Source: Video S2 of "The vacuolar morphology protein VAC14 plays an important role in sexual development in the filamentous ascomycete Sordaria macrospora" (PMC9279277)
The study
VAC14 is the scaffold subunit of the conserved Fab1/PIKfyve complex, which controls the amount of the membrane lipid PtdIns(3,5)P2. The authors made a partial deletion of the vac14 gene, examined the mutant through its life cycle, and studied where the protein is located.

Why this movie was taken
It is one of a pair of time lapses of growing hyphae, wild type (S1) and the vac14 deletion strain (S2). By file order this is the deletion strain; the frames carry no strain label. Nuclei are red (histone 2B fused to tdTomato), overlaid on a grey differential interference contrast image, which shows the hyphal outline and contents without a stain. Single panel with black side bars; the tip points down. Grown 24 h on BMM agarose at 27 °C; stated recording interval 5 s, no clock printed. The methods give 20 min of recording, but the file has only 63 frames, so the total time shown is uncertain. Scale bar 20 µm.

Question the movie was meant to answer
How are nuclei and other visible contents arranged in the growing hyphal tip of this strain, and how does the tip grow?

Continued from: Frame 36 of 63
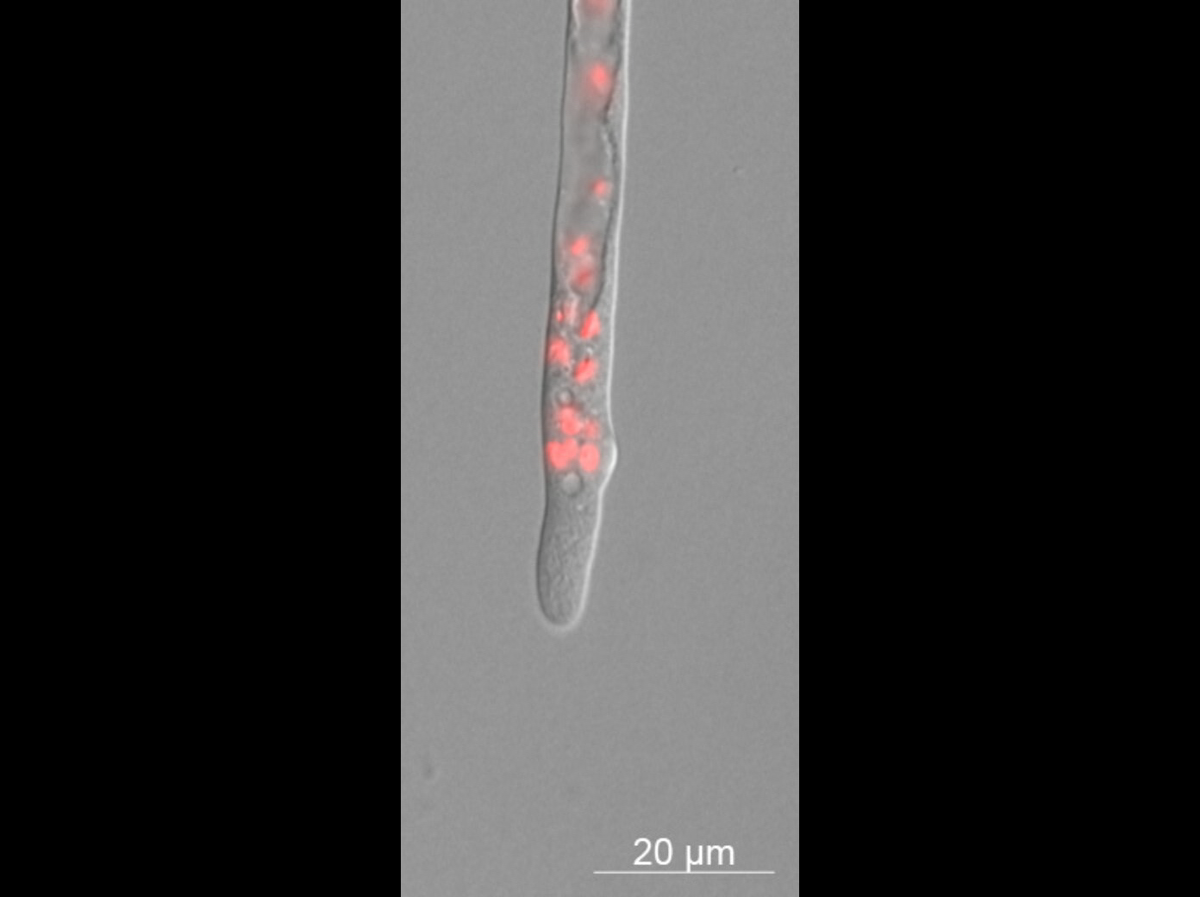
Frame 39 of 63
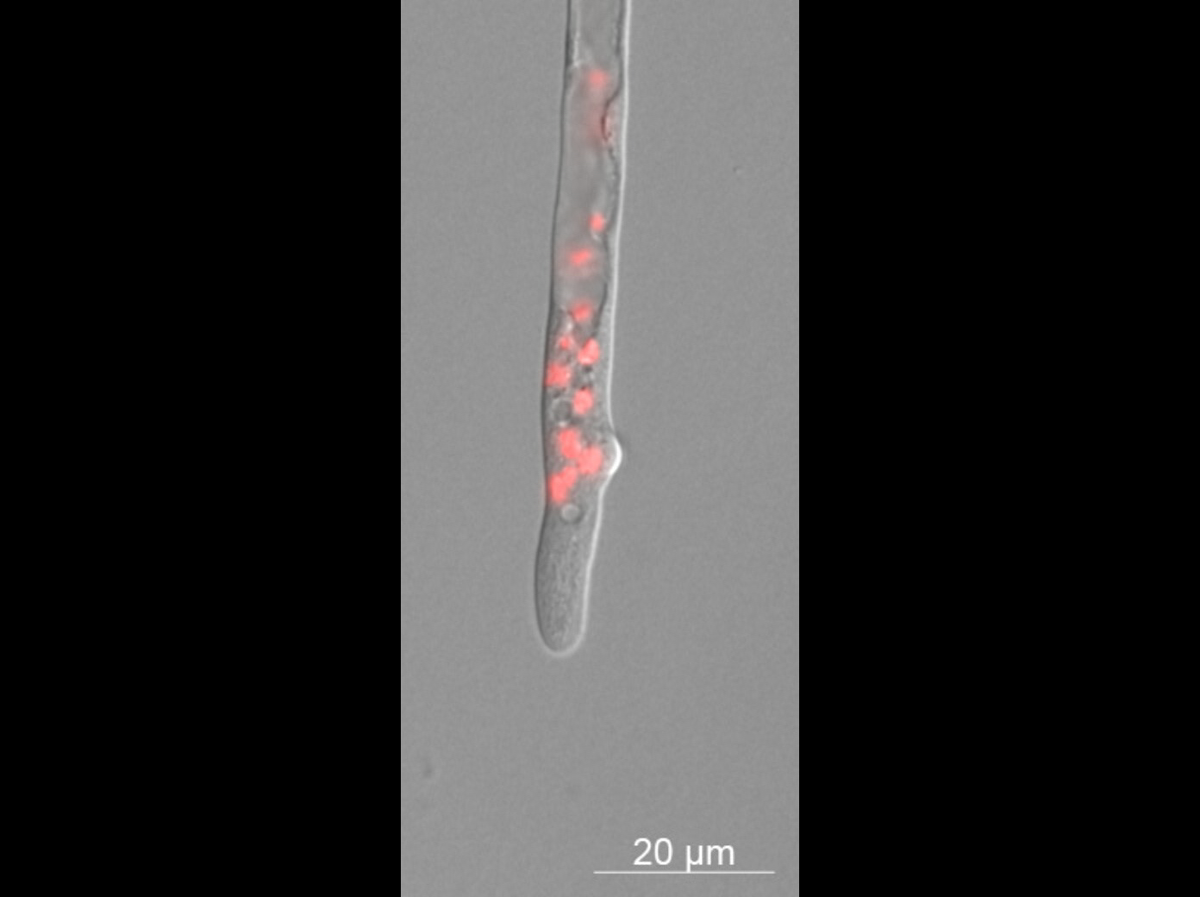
The shoulder now looks like a young branch: its wall keeps swelling, by another 0.5 µm or more, and has narrowed into a distinct dome, while the main apex still gains about 3 µm, just under 1 µm per frame. The hypha is probably sustaining two sites of vesicle delivery, the lateral one much weaker, although no apical spot is visible in the bump.

The leading nucleus beside the bump almost stalls, gaining less than 0.5 µm, while its neighbour pulls about 4 µm ahead and the round body keeps pace with the apex. That nucleus may be held by cytoskeleton directed into the new branch, or may simply sit in slower flow; it has not entered it.

Behind, the second group gains about 3 µm and closes on the stalled nucleus. A round, vacuole-like body between them looks wider, through swelling, fusion or a focus change. The smooth compartment's apparent rear boundary comes into view, making it some 25 µm long. Nuclei along it move unevenly, from nearly 0 to 4 µm, so it probably disturbs nuclear flow without slowing growth.

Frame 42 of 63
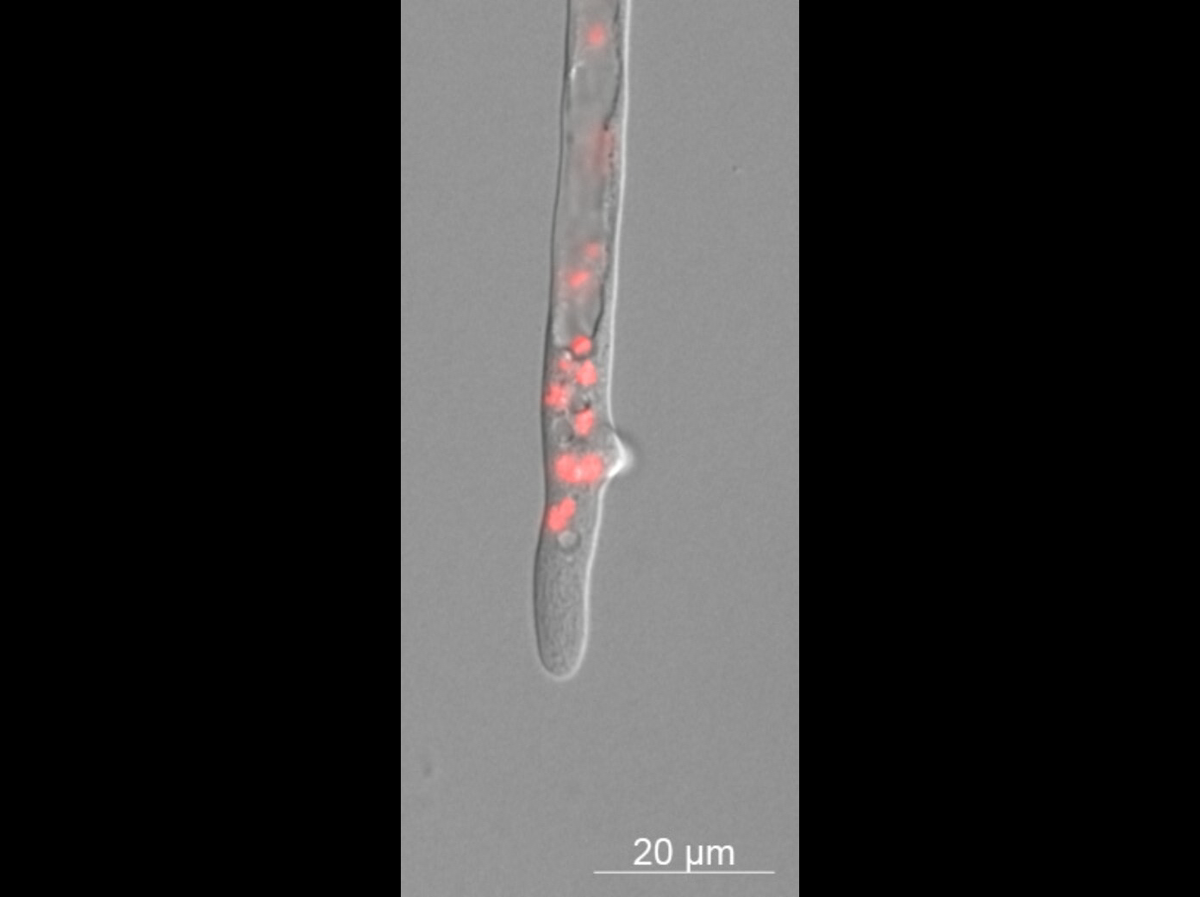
The lateral site continues as a young branch. Its dome pushes out about 1 µm more and becomes narrower and blurred, so it may be growing partly out of the focal plane. The main apex gains about 2.7 µm, still 0.9 µm per frame, so branching has not measurably slowed it.

The nucleus at the branch base creeps forward less than 1 µm. The nucleus behind it moves nearly 3 µm and draws level, so the two lie side by side across the hypha, while the leading nucleus advances about 3 µm and separates from them. The cytoskeleton may be holding the slow nucleus there, but neither nucleus has entered the branch.

Far back, one nucleus apparently reverses, travelling nearly 5 µm away from the tip while its neighbours and the smooth compartment's front move tipward. Bulk tipward flow cannot explain this; microtubule motors probably can, though local backflow is possible. This strengthens the case that nuclei are positioned individually.

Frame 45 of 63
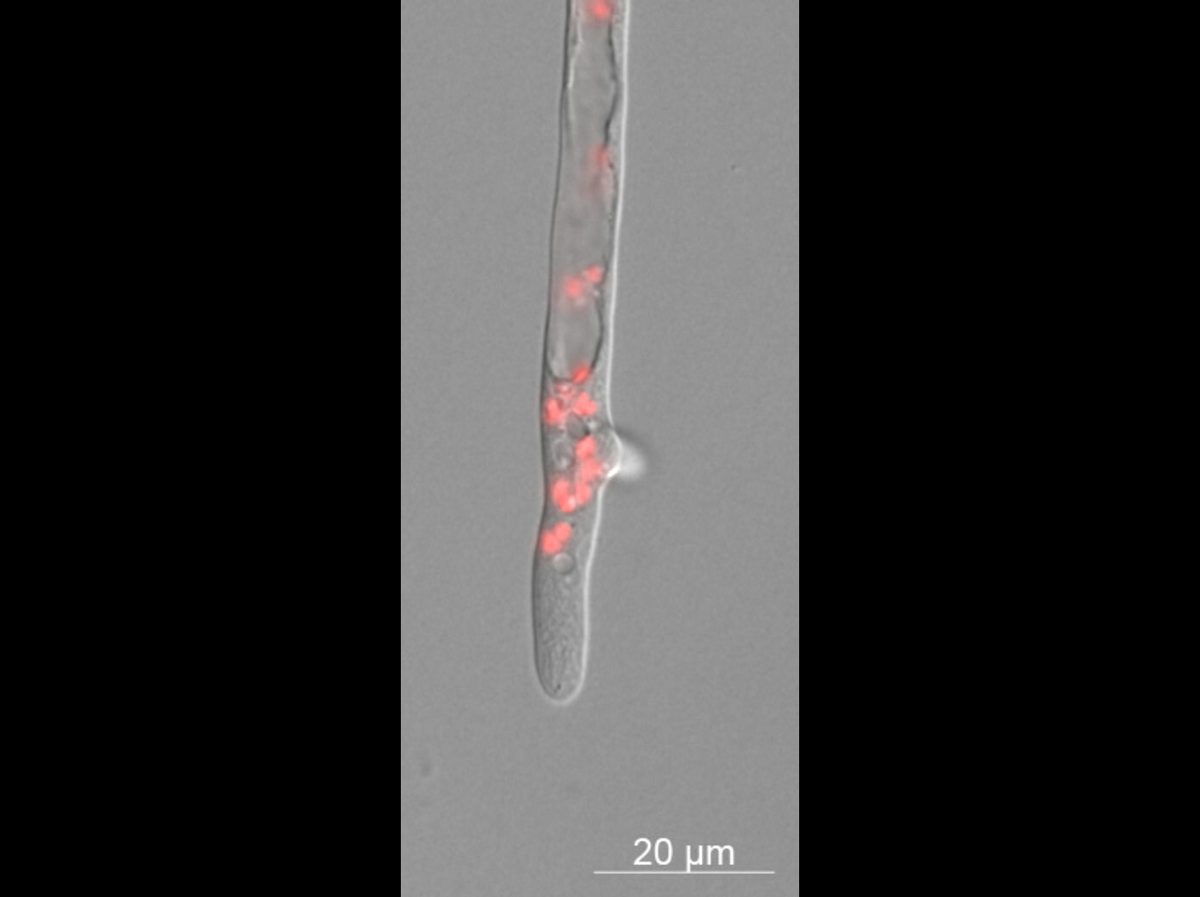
The hypha keeps both growth sites active, and nuclear material at the branch base is now drawn out between them. The branch lengthens by about 1.5 µm, faster than before but still blurred, so it probably grows out of the focal plane. The main apex gains about 2.8 µm, unchanged, with its dark spot visible again and the nucleus-free zone near 16 µm.

Of the two nuclei side by side at the branch base, the one farther from the branch advances about 3 µm. The other lengthens obliquely, then appears as two lobes, one trailing at the branch mouth and one heading tipward. Opposing cytoskeletal pulls could stretch it, but two overlapping nuclei separating would look similar. None is clearly inside the branch.

The smooth compartment's front advances nearly 4 µm and becomes blunter as it presses up behind the nuclear group, flattening a nucleus at its edge and compacting the train. The far-rear nucleus retreats another 3 µm while others move tipward, so its reversal is sustained, favouring motor transport.

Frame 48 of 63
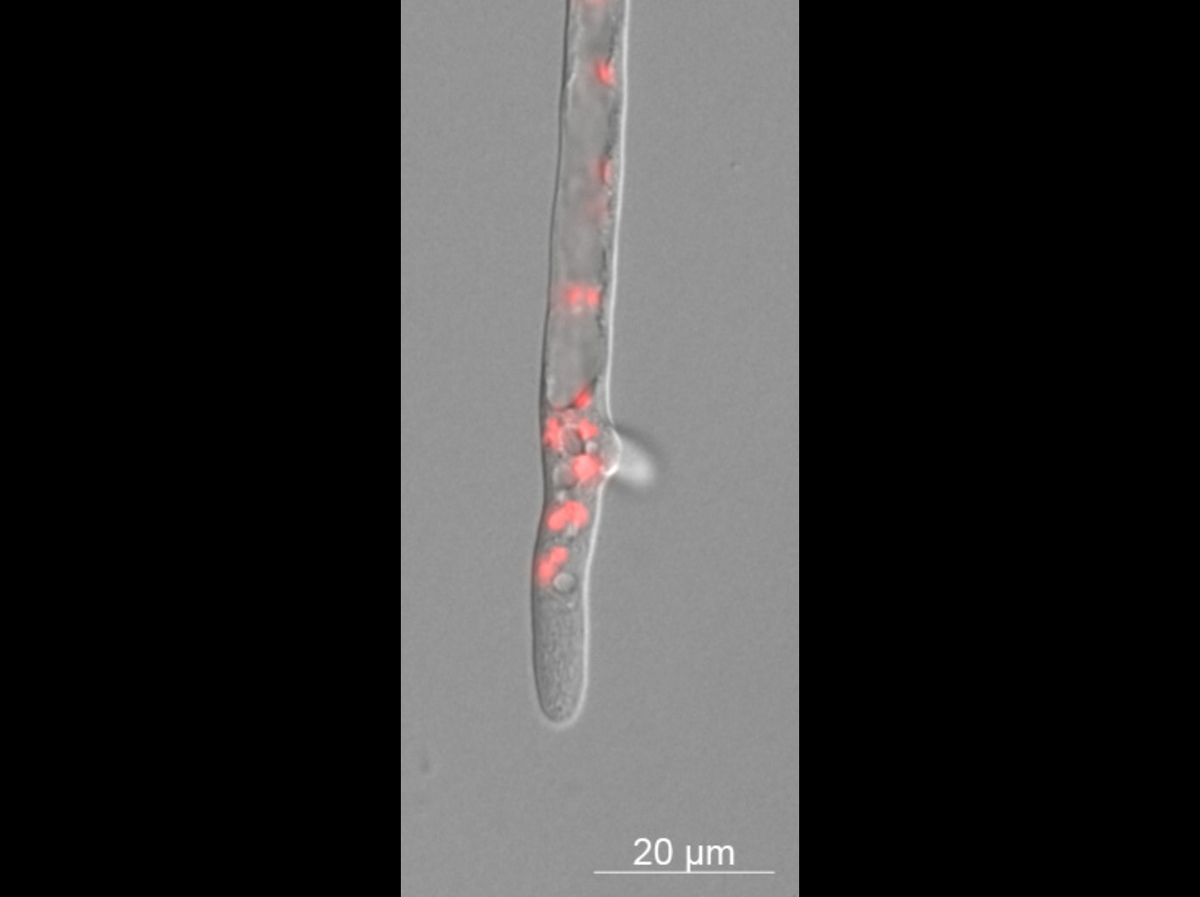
The nuclear material at the branch base resolves into separate nuclei, which supports overlap rather than one nucleus being stretched. The part at the branch mouth hardly moves, and a nucleus from behind travels about 2.5 µm tipward, catches up and overlaps it, so together they form a compact, rounded mass. The two lobes ahead move about 2.5 µm tipward and leave a widening gap. A round vacuole-like body slides past the slow mass, so cytoplasm keeps flowing there and local anchoring, perhaps by cytoskeleton at the branch, is plausible. None of this nuclear signal clearly enters the branch.

The branch extends another 1.5 to 2 µm, still blurred, while the main apex gains about 2.9 µm, unchanged. The smooth compartment advances about 3 µm, and nuclei ahead of it crowd around a slower, ringed vacuole-like body.

At the rear, what appears to be the nucleus that had been retreating turns round and runs about 7 µm tipward, mostly in the first two frames, while those beside the compartment gain only 1 to 1.5 µm. A reversal of direction followed by a burst suggests motor transport, although fast flow in the narrow peripheral cytoplasm remains possible.

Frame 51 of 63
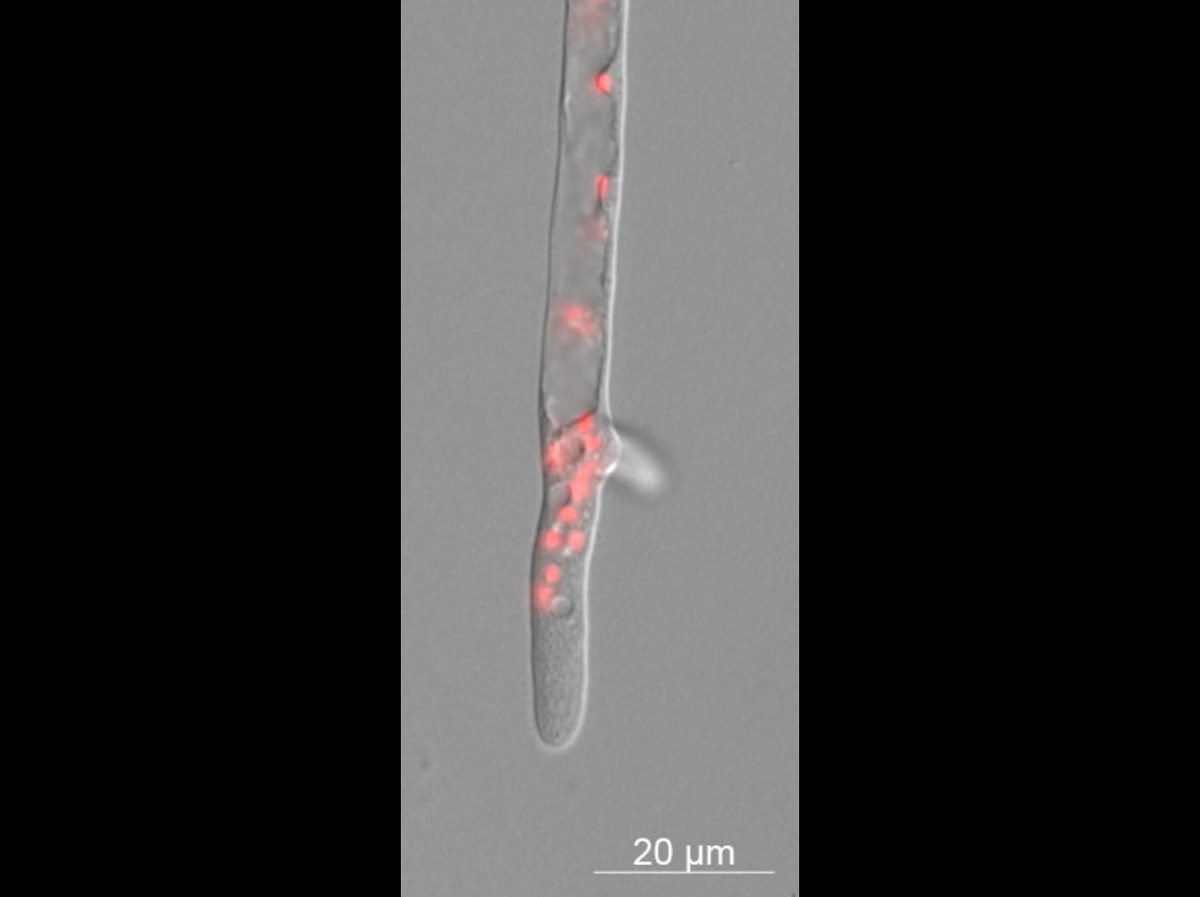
The nuclear group near the branch is being sorted into individual nuclei while both growth sites stay active. The main apex gains about 2.8 µm, and the foremost nuclei and the round body beside them match it, holding the nucleus-free zone near 16 µm. The blurred branch lengthens by about 1.5 µm, so the main tip still shows no measurable cost.

The two lobes ahead of the branch resolve into three round nuclei, so one lobe hid an overlap. They spread apart with no sign of mitosis. The compact mass behind them first tilts toward the branch mouth, then draws out: its front moves about 2 µm tipward while its rear barely shifts. This is probably the overlapping pair starting to separate, with one nucleus still held near the branch mouth or sheltered there. None has clearly entered the branch.

The smooth compartment's front becomes oblique as its edge nucleus advances nearly 3 µm, but the ringed vacuole-like body ahead moves only about 1 µm, so crowding there increases.

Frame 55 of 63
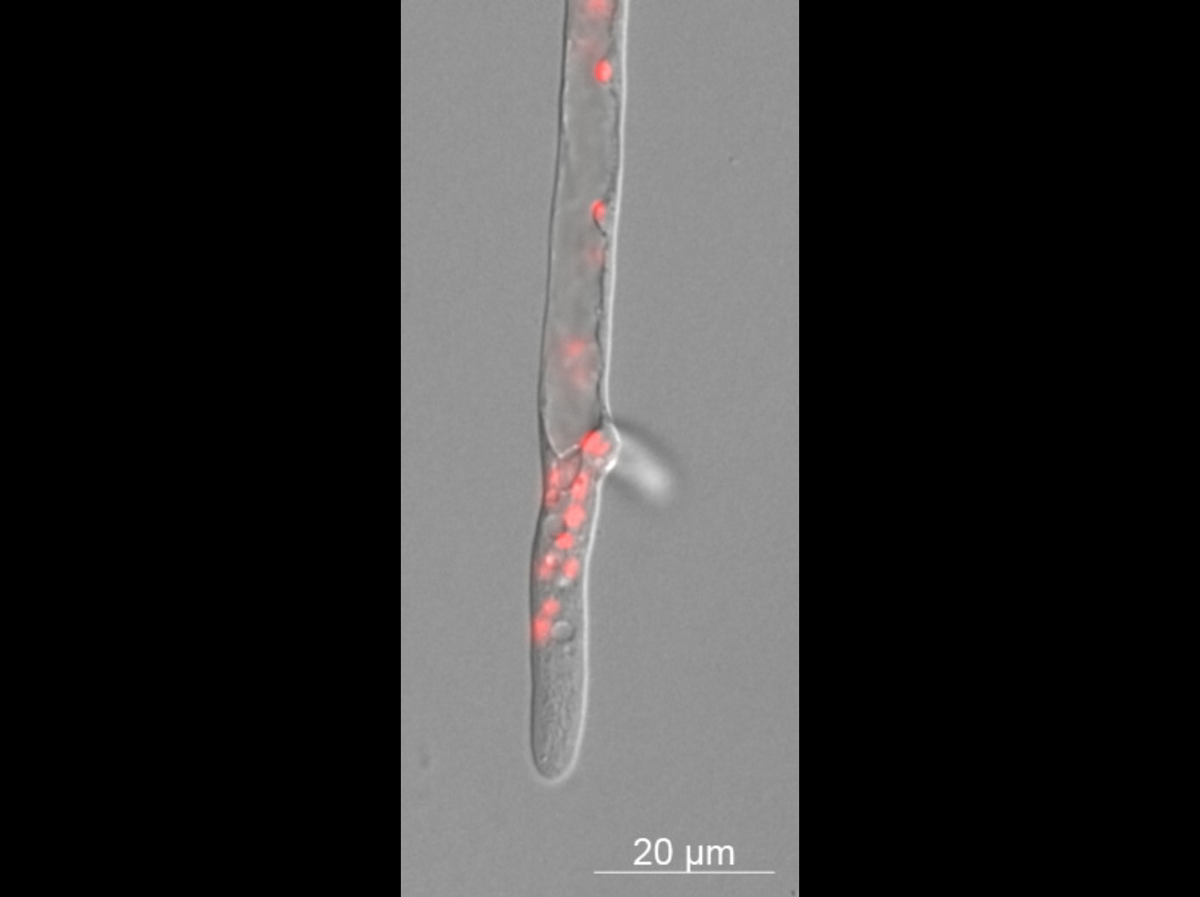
The large smooth compartment now pushes into the level of the branch and displaces the contents ahead of it, while the hypha keeps extending. Its front advances about 3 µm and tapers against the flank opposite the branch. The ringed vacuole-like body, slow before, moves almost as far and is squeezed into a narrower shape, so its membrane is evidently deformable. Two nuclei beside the compartment draw together and shift into the widened branch base, perhaps displaced by it, though pulling toward the branch is possible. They have not clearly entered its tube.

The drawn-out nuclear mass splits into two bodies, and its rear part leaves the branch mouth, moving more than 2 µm tipward. This confirms two separating nuclei rather than one stretched nucleus, and any anchoring of the rear one was temporary.

The apex gains about 3.9 µm and the foremost nuclei keep pace, while the branch adds roughly 1.4 µm. Far back, one nucleus retreats about 1 µm as the next moves 2.5 µm tipward, again suggesting individual motor transport.

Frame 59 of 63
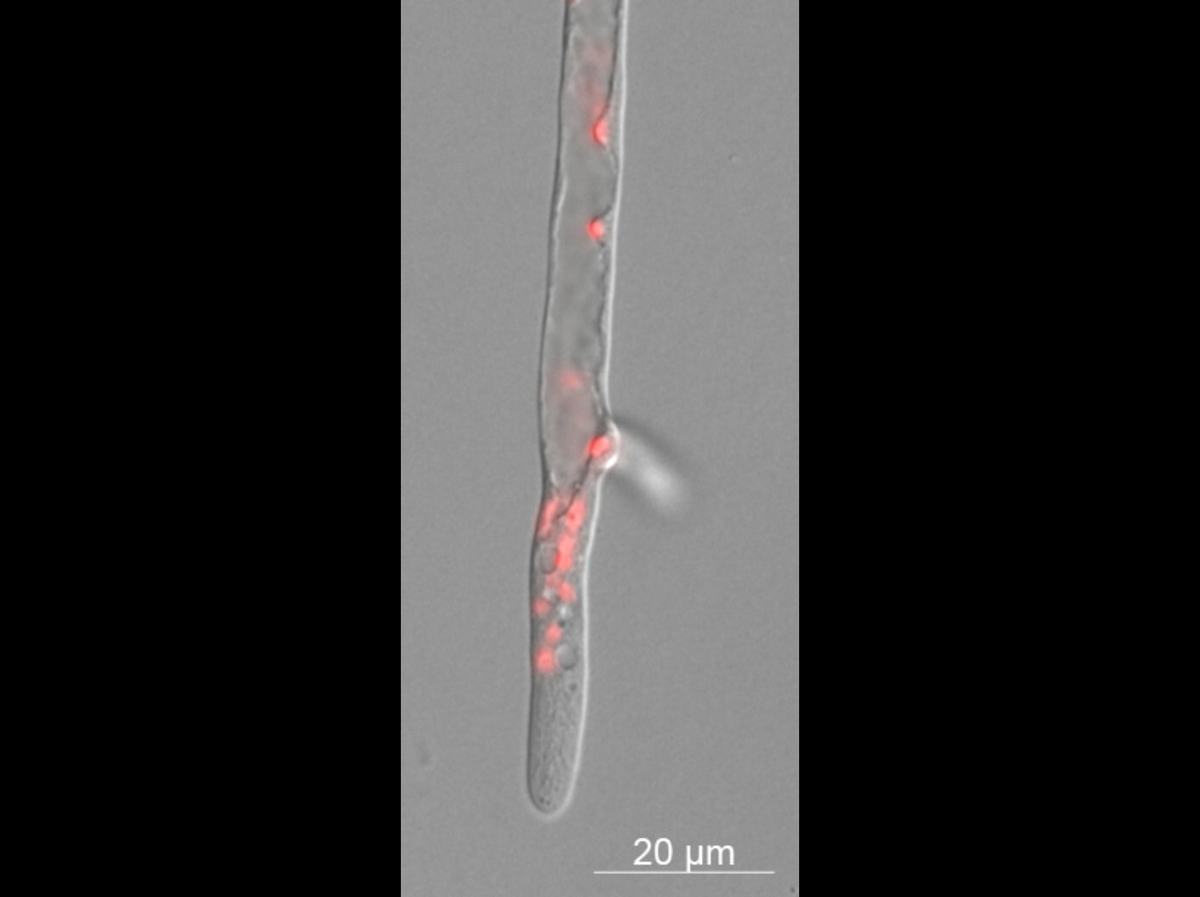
The smooth compartment slides past the branch and keeps crowding the nuclei ahead of it, while both growth sites extend. Its front and the out-of-focus nuclei along it advance about 4 µm, close to the apex, which gains about 4.3 µm. Just ahead of it, nuclei are elongated lengthwise; one drawn-out pair closes on a rounder nucleus that moves only nearly 3 µm, forming an almost continuous column. The ringed vacuole-like body becomes hard to trace where the front squeezes between these nuclei. A second round, vacuole-like body farther ahead, on the flank opposite the branch, moves about 3.5 µm and draws level with the rounder nucleus. Confinement and uneven flow probably shape this file, though overlap exaggerates it.

At the branch mouth, the two nuclei shrink to one in-focus oval, which edges about 0.5 µm toward the branch instead of being carried on tipward. A faint nuclear glow appears in the branch base, so this nucleus is probably being drawn or pushed into the branch, or the second one lies there out of focus. Neither is resolved inside the tube, which gains about 1.5 µm.

Far back, one nucleus accelerates from under 1 to about 3 µm per frame while the next stalls, again indicating unequal transport along the compartment's edge. The foremost nuclei remain 16 to 17 µm from the apex.

